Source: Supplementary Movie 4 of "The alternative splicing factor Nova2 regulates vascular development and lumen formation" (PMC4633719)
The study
The authors ask whether Nova2, an RNA-splicing regulator known from neurons, has a role in blood vessels. They use cultured endothelial cells and zebrafish embryos in which nova2 is knocked down with a morpholino (an antisense oligonucleotide injected at the one- to two-cell stage) or mutated.

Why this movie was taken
It is the control of a pair; the companion movie shows an embryo injected with the nova2 morpholino. The pair was made to check the shape and function of the heart, because blood flow could influence vessels. One wild-type embryo injected with control morpholino, 48 h after fertilization, was removed from its chorion, anaesthetised with tricaine and placed in 3% methyl-cellulose. Its anterior region (head and ventral side of the yolk) was filmed live through a dissecting microscope with a Nikon digital camera for 13 s (391 frames, about 30 per second). Single panel, transmitted light, no fluorescent marker. No clock or scale bar is known. The opening frame is blank white. The caption places the heart just below the head.

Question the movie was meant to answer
What do the size, shape and beating of the heart look like in a control embryo at this stage?

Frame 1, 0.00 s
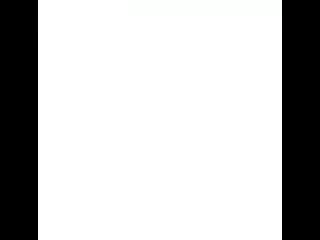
The system is the heart of a zebrafish embryo two days after fertilization, lying just below the head against the front of the yolk. At this age, from other work, the heart is a looped tube with two chambers: an atrium that collects blood returning over the yolk, and a ventricle that drives it toward the head and trunk. Each chamber has a thin muscle wall lined by endocardium, a specialised endothelium. Pacemaker cells at the inflow end start each beat; the excitation crosses the atrium, slows at the atrioventricular canal, then sweeps the ventricle, so the chambers contract in turn, typically two to three times a second. Tricaine blocks sodium channels to keep the body still, and may slow the heart somewhat.

Flow shapes developing vessels, so a vessel defect after nova2 knockdown could be secondary to a weak or malformed heart. This embryo received control morpholino and sets the reference for chamber size, looping and rhythm; Nova2 should be unaffected here.

The opening frame is blank, with no embryo in it, so it says nothing yet about the heart's state. That it is beating and pumping blood is an expectation to be tested in the frames that follow.

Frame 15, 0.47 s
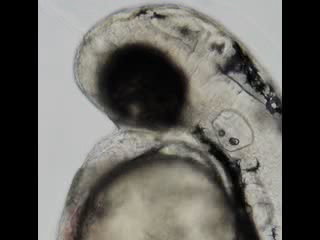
The heart sits in a shallow pericardial cavity between the underside of the eye and the front of the yolk, and it is probably contracting, though a full beat cannot yet be followed. Faint curved contours within the cavity become clearer by the end of this half second, while the eye and the ear, with its two otoliths, stay still. Such a local change fits moving heart walls in an anaesthetised body, but it is slight and compression softens it, so neither rate nor chamber order can be read.

Haemoglobin tints blood over the front of the yolk, where, from other work, the common cardinal veins spread as broad channels draining into the atrium. Red cells are therefore present on the heart's inflow side, though their flow is not resolved here. The pericardium is not ballooned, arguing against the fluid build-up that often accompanies heart failure in embryos. The pigmented eye and trunk melanophores fit normal development at two days.

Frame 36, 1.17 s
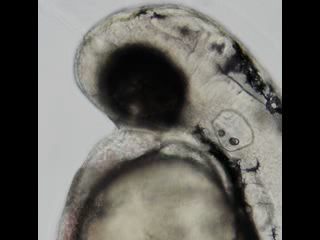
The heart completes about one beat here, and its walls return to the same configuration about 0.67 s apart. At 0.50 s the yolk surface beside the heart drops away from it as the wall contours rearrange. The contours pass through other states at 0.67, 0.83 and 1.00 s, and the same drop recurs at 1.17 s. The eye and otoliths stay still, so cardiac muscle is the likely driver and the yolk surface is tugged passively. This strengthens the earlier "probably contracting". A new heart image arrives only about every 0.16 s, so a single beat length is uncertain by about that much.

A haemoglobin tint lies on the yolk side of the cavity, where the inflow end is expected. At two days, from other work, the atrium lies nearer the yolk and the ventricle nearer the head. The tint strengthens from about 0.9 s onward, but colour is still building up in blocks after the blank opening, so it does not show red cells arriving. The chambers' borders are too faint to give their order of contraction.

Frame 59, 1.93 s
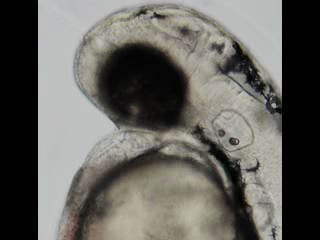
The heart continues to beat, but only two new wall states are seen here, so this interval shows motion rather than a traceable passage of blood. At 1.33 s the headward part becomes speckled and the band along the yolk is slightly darker, as if holding blood. The recording then holds that single image until about 1.77 s. At 1.80 s the walls have changed: fine contours stand inside the cavity, the band is paler, and the yolk surface beside the heart is drawn toward it.

Paling of the headward part during the hold is not evidence of ejection, because red cells over the yolk stop changing at the same time. Between the two states the inflow end probably lost blood, but whether it moved forward into the ventricle or back toward the veins is not resolved. The atrioventricular canal is only beginning to form valve leaflets at this age (PMC4894956), so backflow remains possible. The apparent slowness comes from the held image and says nothing about the beat. The pericardium stays unswollen.

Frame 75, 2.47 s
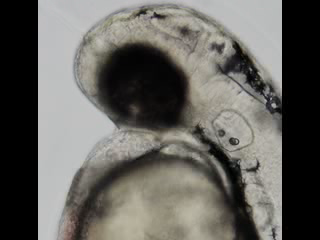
The heart goes through most of a beat here, ending in a quick wall change. The headward part is speckled at 1.97 s and the band along the yolk then pales slightly. By 2.30 s a curved wall line stands near the yolk, the headward part is more evenly dark, and the yolk surface is drawn toward the heart. At 2.47 s that surface drops back and a small rounded contour replaces the line. The darker headward part with a paler band fits red cells moving from the inflow end toward the ventricle, but no cell path is seen. The sharp loss of haemoglobin tint by 2.47 s coincides with a compression refresh and should not be counted as emptying.

The wall line seen at 1.80 s is back at 2.30 s, about 0.5 s later. The drop of the yolk surface at 2.47 s comes 1.3 s after the one at 1.17 s, which would be two beats of about 0.65 s. With images about 0.16 s apart, roughly 1.5 beats per second is more likely than the usual two to three. The pericardium stays unswollen.

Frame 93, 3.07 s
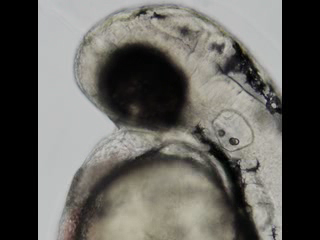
The heart moves into a refilling state here: the small rounded contour of 2.47 s is replaced at 2.63 s by speckled texture, while the band along the yolk darkens, as expected if the inflow end is gaining blood. The yolk surface beside the heart settles back at the same time, so this is a real mechanical change.

The recording then holds one image until about 2.93 s. The steady deepening of the haemoglobin tint during that time is colour detail being refined in a still image, so it does not show slow filling, and the lack of an emptying does not show a missed beat. At 2.97 s a new state appears with the band a little paler, so blood may already be leaving the inflow end again. The speckles in the headward part could be red cells or wall texture. The eye and otoliths stay still and the pericardium remains unswollen. Chamber order remains unresolved.

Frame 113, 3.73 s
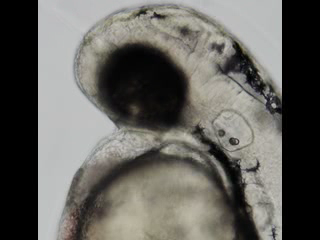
The heart now shows the clearest alternation so far, with its inflow end emptying as its headward part fills, then the reverse, as expected of an atrium and ventricle contracting in turn. At 3.10 s the band along the yolk is palest, the headward part is darkest, and the yolk surface beside the heart is drawn toward it. At 3.27 s that surface drops back while some haemoglobin tint remains headward. By 3.43 to 3.60 s the headward tint has faded and the band is darker again. Probably the atrium pushes red cells into the ventricle, which then ejects them while venous blood refills the atrium. A compression refresh near 3.23 s affects the colour, but the brightness and wall changes agree with this reading.

The drawn-in state of 2.30 s recurs at 3.10 s, about 0.8 s later. Over the three beats since 1.17 s, however, the drop of the yolk surface recurs about every 0.7 s. The rate is therefore near 1.4 beats per second, slower than typical; a cool stage or tricaine could explain it. Individual cell paths and valve function remain unresolved.

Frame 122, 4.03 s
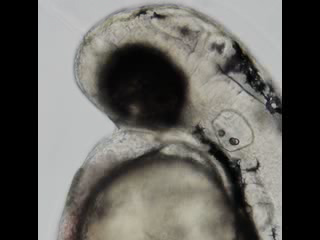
The heart empties its inflow end once more, a sign that the alternation is repeating. At 3.77 s the band along the yolk is paler, the headward part is darker and the yolk surface beside the heart is drawn toward it. At 3.93 s that surface drops back, rounded contours emerge in the headward part and the band is darker than before. That fits red cells passing toward the ventricle, then the inflow end beginning to refill, though no dense bolus is seen arriving and this transfer is less clear than the last one.

The stronger tint along the band at 4.03 s appears while the walls are unchanged and the still eye changes too, so it is a compression refresh rather than venous refilling.

The drawn-in state recurs about 0.67 s after that at 3.10 s, which fits roughly 1.5 beats per second. The pericardium remains unswollen.

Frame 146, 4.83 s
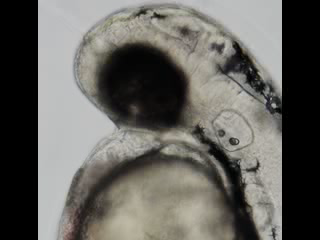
The heart's inflow end fills by the end of this interval, although the first part of the sequence is unseen. The recording holds the image of 3.93 s until about 4.37 s, so the steady tint and the unchanged rounded contour in that time do not show a filled, resting atrium. At 4.40 s the contour has gone. At 4.57 s the yolk surface beside the heart moves away from it, as in earlier beats, and at 4.73 s the band along the yolk becomes darker than at any time so far. Probably venous return is refilling the atrium after a contraction that fell mostly within the hold.

The change at 4.83 s coincides with a compression refresh that also sharpens the still head and eye, so it is not atrial emptying. These refreshes recur every 0.8 s, distinct from the wall movements, which recur about every 0.7 s. The rate near 1.4 to 1.5 beats per second therefore rests on the walls, and the hold neither supports nor weakens it. The pericardium remains unswollen.

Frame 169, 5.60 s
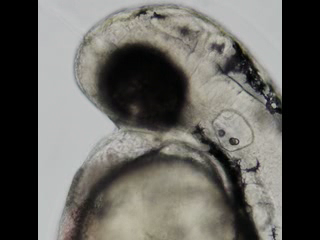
The heart again passes blood from its inflow end toward its headward part. Haemoglobin still fills the band along the yolk at 4.90 s, and its dark part lies toward the headward edge. At 5.07 s a rounded dark patch lies beyond that edge while the band is at its palest so far. The patch is broken up at 5.23 s and the band is darker again. This order fits the atrium filling the ventricle, which then ejects while venous blood refills the atrium, though neither chamber border nor the outflow is resolved.

The recording then holds one image until about 5.53 s. At 5.57 s the headward part is speckled again, with darker spots, but the band is also dark and the yolk surface has moved away. These belong to the refilling part of the beat, so the dark spots are not a second transfer and do not mark a faster rate. The pericardium remains unswollen.

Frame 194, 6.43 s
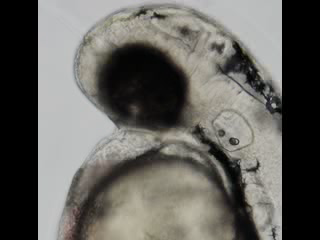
The heart repeats its filling and emptying here, in one well-sampled beat. At 5.57 to 5.70 s the band along the yolk is dark with blood and the headward part is speckled. At 5.87 s the rounded patch, probably blood entering the ventricle, is back and the band is palest. By 6.03 s the patch has broken up, and at 6.20 to 6.37 s the band is dark again. This order fits the ventricle filling from the atrium, then ejecting while the inflow end refills. The greyer rounded shape at 6.20 to 6.43 s appears while the band is full, so it is probably wall texture or blood still near the inflow end rather than a new transfer.

The two true patches, at 5.07 and 5.87 s, are about 0.8 s apart. The yolk surface drops away from the heart at 5.57 and 6.20 s, about 0.63 s apart. Given images every 0.16 s, these agree with roughly 1.4 beats per second. The pericardium stays unswollen.

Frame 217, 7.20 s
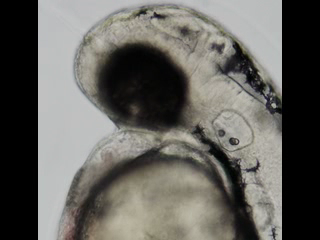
The heart fills its headward part once more, and then its activity cannot be followed. At 6.53 s the rounded dark patch re-forms with a curved contour around it, probably chamber wall, while the band along the yolk becomes pale. This is the same state as at 5.87 s, about 0.67 s later, and again fits blood passing from the atrium into the ventricle.

From 6.53 to 7.20 s the patch does not change, but the recording is holding a single image: the red cells over the yolk stop changing too. The slow strengthening of haemoglobin colour in the patch and the greying of the band are refinements of that image. The interval therefore gives no evidence that the heart paused, slowed or stayed filled, and a beat at the earlier rate would simply have gone unseen. The pericardium remains unswollen.

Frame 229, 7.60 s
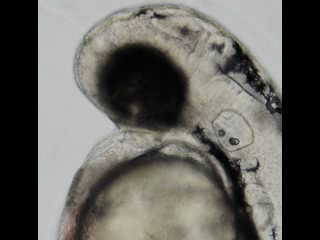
The heart is seen moving again at 7.47 s, and it is in a different part of its beat. Until 7.43 s the recording still holds the image that arrived at 6.53 s, so the patch of blood and its curved wall are old. At 7.47 s the patch is gone, diffuse haemoglobin tint and specks remain, and fine streaks run nearly parallel to the front of the pericardial cavity. The band along the yolk is somewhat darker, as expected if the inflow end is regaining blood.

Almost a second separates these two states, long enough for more than one beat at the rate seen earlier. The step therefore does not show how fast the ventricle contracts, although it does show that the heart is still beating. Ventricular ejection is a reasonable guess for the loss of the patch, but no outflow is resolved. The pericardium stays unswollen.

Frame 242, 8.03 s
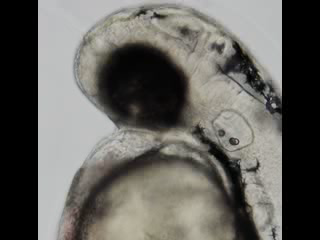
The heart refills its inflow side after the state seen at 7.47 s. At 7.63 s the streaks along the front of the pericardial cavity give way to mottled texture, and the band along the yolk is clearly darker, as expected of blood returning over the yolk. At 7.80 s the band is paler and dark specks gather where the inflow end meets the headward part. Probably some red cells are beginning to move toward the ventricle, but the chamber border is too faint to be sure.

The recording holds the image of 7.80 s until about 8.00 s. The strengthening tint at the junction and the fixed pattern of specks in that time say nothing about filling or about whether the specks are red cells. The change at 8.03 s coincides with a compression refresh and remains provisional. A new compact patch would be expected only about once in 0.7 s, so its absence here is not informative. The pericardium stays unswollen.

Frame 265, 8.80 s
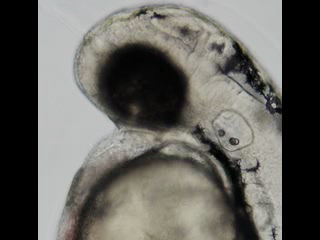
The heart goes through one full cycle of wall movement here, well sampled from start to end. At 8.13 s a fine line stands inside the pericardial cavity, the headward part is evenly dark and the yolk surface beside the heart is drawn toward it. At 8.30 s that surface drops back, and a small dark loop appears where the inflow end meets the headward part. At 8.47 s the loop has broken up into specks and the band along the yolk is darkest, probably refilled by venous blood. By 8.63 s the band is paler, and at 8.80 s the line and the drawn-in yolk surface are back. The loop is probably a chamber wall curving around blood near the atrioventricular junction.

The two line states are about 0.67 s apart, as is the earlier one at 7.47 s from that at 8.13 s, so the rate is near 1.5 beats per second. The inflow band keeps some haemoglobin tint throughout, so complete atrial emptying is not shown. The pericardium stays unswollen.

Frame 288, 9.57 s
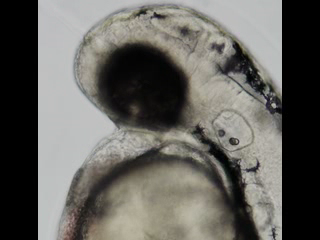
The heart makes one fast wall change early in this interval and then refills its inflow end. The wall line lying inside the cavity is present from 8.80 to 8.93 s, with the band along the yolk pale. At 8.97 s the line is lost, a curved contour follows the front of the pericardial cavity more closely, a small dark loop appears at the junction and the yolk surface drops away from the heart. If line and curve are the same wall, a chamber has moved outward, but they could be different layers, such as myocardium and pericardium. By 9.10 s the loop has given way to speckles and the band is darker, as venous refilling would produce.

From 9.10 to 9.57 s the recording holds one image, so the unchanged curve and texture do not show a pause.

The loop last appeared at 8.30 s, about 0.67 s before this one, which supports a rate near 1.5 beats per second. The pericardium remains unswollen.

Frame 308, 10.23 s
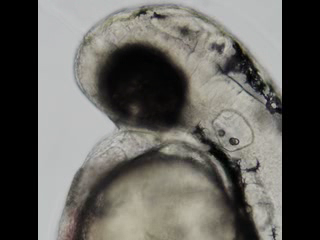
The heart runs through what is probably one full beat here. At 9.60 s a smooth arched wall bulges headward from beside the yolk, the headward part is evenly dark and the yolk surface is drawn toward the heart. By 9.77 s the arch is lost and the headward part is only speckled, through 9.93 s. At 10.10 s the arch is back in nearly the same place with the yolk surface again drawn in, and it is still there at 10.23 s.

The arches are about 0.5 s apart, but the drawn-in state before them was at 8.80 s, 0.8 s earlier. With images every 0.16 s and a held image just before 9.60 s, the two spacings average to about 0.65 s, or roughly 1.5 beats per second, and do not show a faster beat. The second arch forms while still tissue is unchanged, so it is real wall motion. The arch is probably a chamber wall near the atrioventricular junction. Because the haemoglobin colour under it differs between the two, I cannot assign it to filling or emptying. The pericardium remains unswollen.

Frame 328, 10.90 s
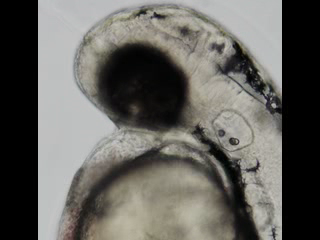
The heart makes one fast step early on: the arched wall of 10.10 to 10.23 s is replaced at 10.27 s by a small dark loop at the junction, and the yolk surface beside the heart drops away from it. By 10.40 s only speckled texture remains. The same order was seen near 8.3 and 9.0 s, so arch, loop and speckles are probably successive phases of one beat. While the arch stands the headward part is evenly dark, and it becomes paler as the loop forms. One possibility is that the arch is a chamber holding blood and the loop its contraction, but which chamber is not established.

The recording then holds one image until about 10.70 s. The slow strengthening of haemoglobin tint at the junction in that time is therefore not evidence of venous refilling, and an arch could have been missed. At 10.73 s a new, still speckled state appears with the band paler. The interval neither confirms nor alters a rate near 1.5 beats per second. The pericardium remains unswollen.

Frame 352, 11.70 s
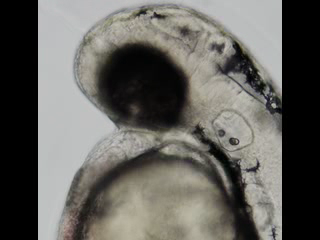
The heart goes through one full beat here, and the arched wall again collapses quickly between one image and the next. At 10.93 s the arch bulges headward over blood, the headward part is at its darkest and the yolk surface beside the heart is drawn toward it. At 11.07 s the arch is reduced to a small loop at the junction, the headward part is paler, the band along the yolk is darker, and the yolk surface drops back. Speckled states follow at 11.23 and 11.40 s, and a paler arch is back at 11.57 s.

The band is pale, not full, when the arch stands. A filled atrium on the yolk side is therefore an unlikely explanation. More simply, the arch bounds a headward chamber, perhaps the ventricle, that has received blood, and its collapse is that chamber emptying while the inflow end refills. No outflow is seen to prove this.

The arches are about 0.64 s apart. Counting from 9.60 s, four arches average 0.66 s, or about 1.5 beats per second; the one missing near 10.6 s fell in a held image or between images. The pericardium remains unswollen.

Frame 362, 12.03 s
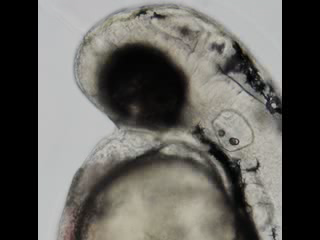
The heart repeats the fast step of its beat: the arched headward wall draws in within one image step, under about 0.2 s. The arch present at 11.70 s is a small loop at 11.73 s, and by 11.90 s the loop has faded into speckles. Meanwhile the headward part becomes paler and the band along the yolk becomes darker, and the yolk surface beside the heart drops away from it. This fits a headward chamber, perhaps the ventricle, emptying while venous blood refills the inflow end.

The same order followed the arch at 10.93 s, with the collapses about 0.67 s apart, so roughly 1.5 beats per second gains support. Outflow is not seen, so ejection is inferred; blood could partly slip back toward the inflow end, which would also darken the band. The stronger tint in the band at 12.03 s coincides with a compression refresh and adds nothing to the evidence for filling. The pericardium remains unswollen.

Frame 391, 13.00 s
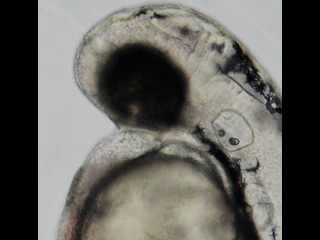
The heart's two parts take turns here, the headward part, probably the ventricle, darkening as the inflow end loses blood and paling as it refills. At 12.20 s the band along the yolk is pale, the headward part is dark, and the yolk surface is drawn toward the heart. At 12.37 s that surface drops back and the headward part pales. By 12.53 s the band is darkest, and a wall contour stands inside the pericardial cavity through about 12.83 s. At 12.87 s the band is pale and the headward part dark again, and at 13.00 s the yolk surface drops once more. A compression refresh near 12.83 s affects colour but not this order.

The two emptyings, about 0.67 s apart, again support roughly 1.5 beats per second. Counting the drops of the yolk surface from 0.50 to 13.00 s gives about 18 beats, or 1.4 per second. That is slower than about 2.2 per second in slightly older embryos, where 0.6 mM tricaine made no significant difference (PMC13498993), so a cool stage is at least as likely a cause as the anaesthetic. This control heart beats throughout, holds blood and lacks pericardial swelling; chamber size, looping and outflow cannot be measured.

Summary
The heart lies in a shallow pericardial cavity between the eye and the front of the yolk. Blood returning over the yolk should fill the atrium, which contracts to fill the ventricle, and the ventricle ejects toward the head and trunk (known from other work). After the blank opening, the heart walls move in a body stilled by tricaine, and the texture of red cells over the yolk keeps changing, so blood is moving. A repeating sequence runs through the movie. The band along the yolk darkens with blood, then pales as the headward part darkens, with a rounded patch (5.07, 5.87, 6.53 s) or an arched wall (9.60, 10.10, 10.93, 11.57 s). A small loop follows (8.30, 8.97, 11.07, 11.73 s) as the yolk surface drops away, and the band refills. The recording gives a new image only about six times a second and sometimes holds one, most clearly at 6.53 to 7.43 s and 9.10 to 9.57 s. These holds are not cardiac pauses. The pericardium never swells.

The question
Partly answered. This control heart beats throughout the sampled parts of the movie, holds blood and occupies a compact cavity with no oedema. About 18 beats fit between 0.50 and 13.00 s, or 1.4 per second, and the walls keep this rhythm before and after the long hold. No arrhythmia is evident, though irregularity below about 0.2 s would be missed. Brightness of the inflow band and headward part changes in opposite phase, which supports two chambers filling in turn; clear examples are 3.10 to 3.60 s, 8.13 to 8.80 s and 12.20 to 12.87 s. Chamber size, looping, valve function and outflow cannot be measured, because borders are faint. In the companion knockdown movie, wall motion recurs at a similar 1.4 per second, so beat rate shows no obvious difference, but this is one embryo of each.

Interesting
First, the beat is slower than about 2.2 per second reported in slightly older embryos, where 0.6 mM tricaine made no significant difference (PMC13498993). A cool stage, younger age or a higher dose could explain it. Confidence in the rate is fairly high, in the cause low; imaging at controlled temperature with and without tricaine would test it.

Second, the inflow band often keeps some haemoglobin tint when it is palest. The atrium may empty incompletely, blood may slip back through a canal whose valve is only beginning to form at 48 h (PMC4894956), or veins over the yolk may overlie it. Confidence is low; tracking labelled red cells with light-sheet imaging would separate these.

Third, the arched wall collapses to a loop between successive images, within about 0.2 s, while the headward part pales and the band darkens. This suggests a headward chamber, perhaps the ventricle, emptying as the inflow end refills, rather than a filled atrium contracting. Confidence is high for the movement, low for the chamber. A myocardial reporter with calcium imaging would identify it.

